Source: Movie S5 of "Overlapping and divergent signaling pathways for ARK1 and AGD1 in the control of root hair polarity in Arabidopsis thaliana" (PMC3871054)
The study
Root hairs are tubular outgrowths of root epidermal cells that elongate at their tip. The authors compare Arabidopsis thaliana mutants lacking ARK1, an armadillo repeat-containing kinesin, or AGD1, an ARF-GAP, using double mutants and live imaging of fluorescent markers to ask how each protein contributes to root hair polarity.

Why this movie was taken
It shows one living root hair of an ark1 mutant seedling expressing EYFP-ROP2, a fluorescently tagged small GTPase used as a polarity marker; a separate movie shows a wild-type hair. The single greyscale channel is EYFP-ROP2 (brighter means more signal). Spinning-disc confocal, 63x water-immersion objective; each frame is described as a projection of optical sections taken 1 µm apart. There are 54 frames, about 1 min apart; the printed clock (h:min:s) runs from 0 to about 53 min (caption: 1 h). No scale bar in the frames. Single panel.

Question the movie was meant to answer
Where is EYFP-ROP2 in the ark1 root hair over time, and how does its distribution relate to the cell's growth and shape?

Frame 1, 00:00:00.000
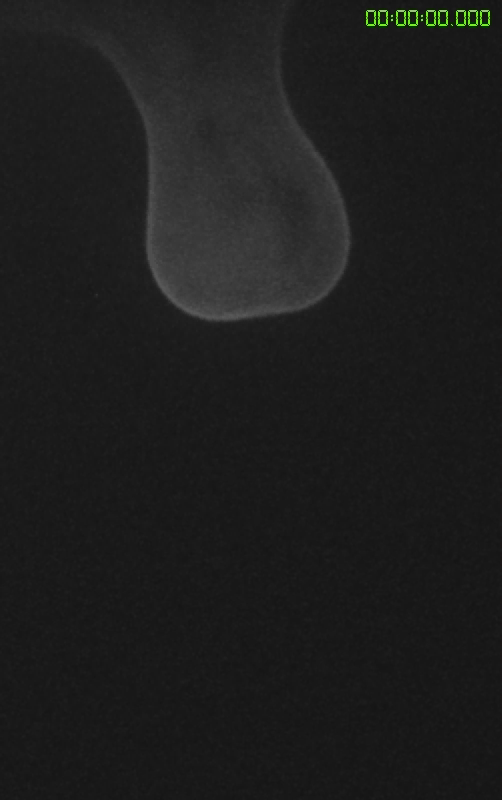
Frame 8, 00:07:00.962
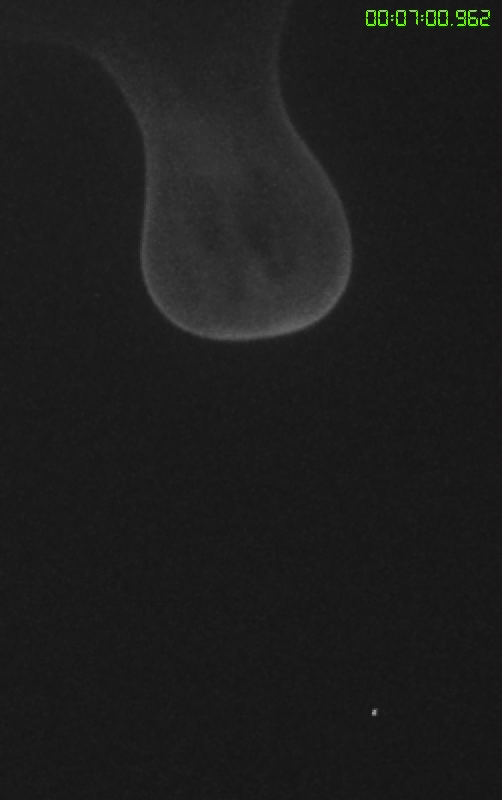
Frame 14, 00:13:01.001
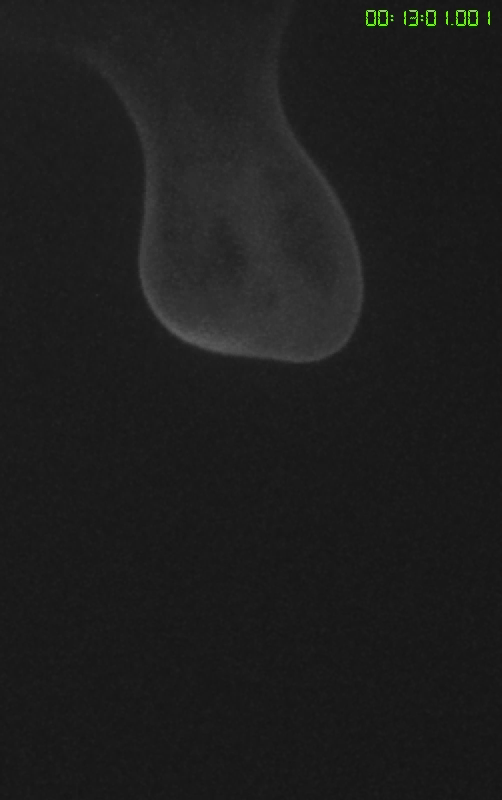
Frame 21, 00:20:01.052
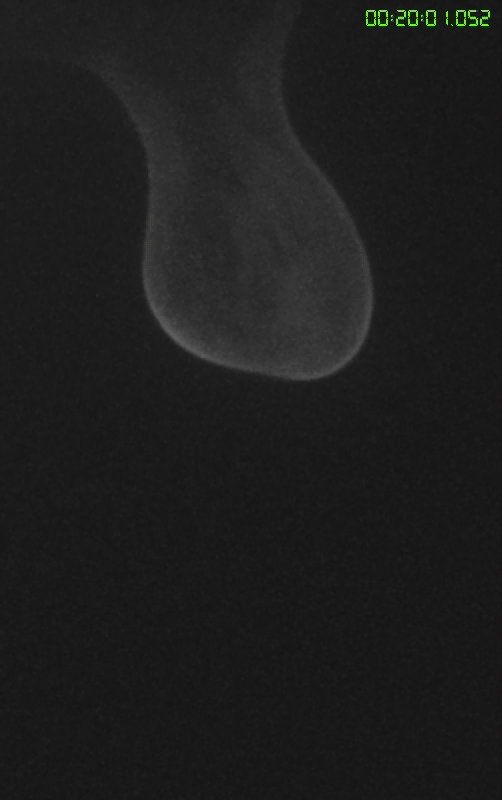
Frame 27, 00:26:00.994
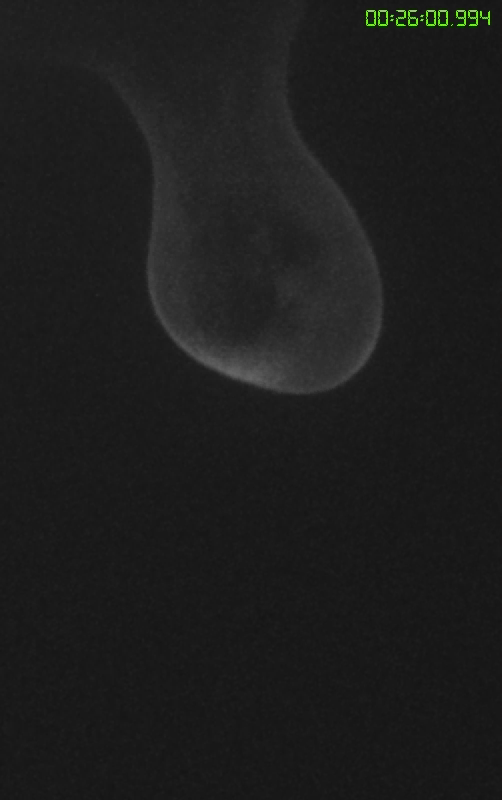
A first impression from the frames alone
Compact ROP2 patches repeatedly assemble on the flattest part of the front, then in the last ten minutes ROP2 stays on the most curved part. Frames: the three clearest patches with haze (about frames 4-5, 14 and 26-27) each form on a flat or slightly hollow stretch that lags behind the leading bulge, not on the bulge itself. From about frame 44 the rule reverses: the crescent sits on the bulge and narrows with it. Knowledge: polarity domains in tip-growing cells are usually expected at the convex apex, and models link domain position to cell geometry or wall stress. Inference: the hair may first recruit ROP2 to regions that have expanded least, a negative feedback that keeps the dome broad, and then switch to positive feedback that locks ROP2 onto the tip. The notes describe wandering but not this geometric rule. Caveat: a flat facet seen edge-on could stack more membrane in the projection and look brighter.

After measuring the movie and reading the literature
Wandering ROP2 patches often sit beside the bulge
In one swollen ark1 root hair, patches of the polarity protein ROP2 sat off the most curved bulge for the first 27 minutes and settled on it in the last ten, but they rarely sat on the flattest part, and nothing here shows that the cell senses flatness.

Two things speak against the finding and come first. The ROP2 peak rarely lies on the flattest part of the front: 3 of 26 early frames fall within 14° of it. And the decisive control, a neutral membrane marker in the same hair, does not exist in this paper.

What remains is narrower. In the one wild-type hair filmed, ROP2 sits on the most convex part of the tip: signal and curvature are positively related in 40 of 40 frames (mean rho +0.78). In this one ark1 hair they are negatively related in 19 of 26 early frames, the peak is on below-median curvature in 18 of 26, and it is never (0 of 26) near the curvature maximum of the bulging side. In the last 12 minutes the peak is in the most curved quarter in 10 of 11 usable frames. The return to the bulge is gradual, beginning near frame 38.

The patches are real. They appear on the right shoulder (f3-10), left flank (f14-22), facet (f26-27) and left flank again (f28-33). A flat wall seen edge-on does not explain them, because later and hollower facets are not bright. Haze beneath the membrane rises with the early patches, so part of that signal may be cytoplasm. With about four independent episodes the statistics are thin: the early anti-correlation is below all 17 time-shifted pairings, yet 10 of 65 angular shifts match it.

I then asked whether ROP2 leads growth, which would place patches on flat membrane without any sensing of flatness. The first patch fits: local growth rose from 2.4 to 4.4 px/min, stayed up, and the shoulder rounded. The next did not (1.5 falling to 1.0), and the third rose only briefly (0.8, 1.3, 0.9). The left-right lag correlation (0.69, p = 0.06) falls to 0.38 (p = 0.31) without the first episode. So a lead is seen in 1 of 3 early episodes and is not established.

The best reading is a ROP2 patch that wanders, uncoupled from the apex, until a narrow tip forms. The cause is untested. The paper already reports this wandering in this hair. Its Fig 5D shows one more ark1 hair with ROP2 first on corners, then on a facet. Yeast theory describes a polarity cap that wanders off the tip when mechanical feedback is weak. New here are only the counts of ROP2 position against curvature in one hair, and its late return to the bulge.

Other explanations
1. Recruitment to least-expanded or flattest membrane, then a switch to positive feedback (the reader's idea), about 8%. For: f26-27; below all time shifts; rim anomalies negatively related to curvature 2-4 min earlier (r -0.32 to -0.34). Against: 3 of 26 frames on the flattest point; 10 of 65 angular shifts as strong; the hollowest facet, f49-54, recruits none; f14-22 patch did not make its flank expand. The proposed feedback itself is untested.
2. Random wandering with no geometric relation at all, about 18%. For: about 4 episodes, angular-shift result. Against: time-shift result, 0 of 26 peaks near the bulge maximum.
3. Cytoplasm or vacuole position sets brightness, about 7% as whole cause, probably contributes. For: haze rises with early patches. Against: f14, f26, f30 have rim x1.28-1.62 with deep cytoplasm at x0.83-1.02.
4. Edge-on flat facet, about 2%: later flat facets are not bright. The decisive test, a neutral membrane marker in the same hair, does not exist in the paper.

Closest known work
PMC3871054 (source, passages opened): same hair, same wandering. Left as new: the frame counts of ROP2 position against curvature in this one hair and the late return to the bulge.
PMC7872284 (passages opened), nearest in idea: yeast mating-projection model in which, without or with weak mechanical feedback, the polarity cap wanders off the projection tip. Same: cap off the tip versus held at it. Differs: yeast, theory.
PMC5698331 (passages opened): in guided pollen tubes active ROP1 shifts, then growth turns. Here that lead is seen in 1 of 3 early episodes.
PMC2031828 (passages opened): mrh2 kinesin mutation with constitutively active ROP2 gives bulbous hairs; no ROP2 patch dynamics in the passages read.
PMC13421924 (opened): commentary on a root-hair growth model; no such rule.
PMC10625565 (abstract only). Yoo et al. 2012 (agd1), cited by the source for similar ROP2 behaviour, was not found and not read, so it may already show this.

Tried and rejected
Global-threshold outline failed in dim late frames; replaced by radial edge tracing. Neck registration gave a false 113 px shift; replaced by shank-edge drift. Frame 51's rim peak at 30° (x4.28) is an outlier, taken to be a bright speck, and left out of the counts. Absolute growth versus rim was negative at most lags, f2-42, and left-flank growth did not follow left-flank rim (r -0.19 to -0.58; best -0.15). Left-right lag correlation rejected as general evidence of a ROP2 lead because it depends on episode 1. Facet rim against later curvature change is weak (r up to 0.24). Movie2 test uninformative. My first version rated the ROP2-leads-growth reading too highly and said every early patch avoided the curvature maximum; both are now narrowed to counts.

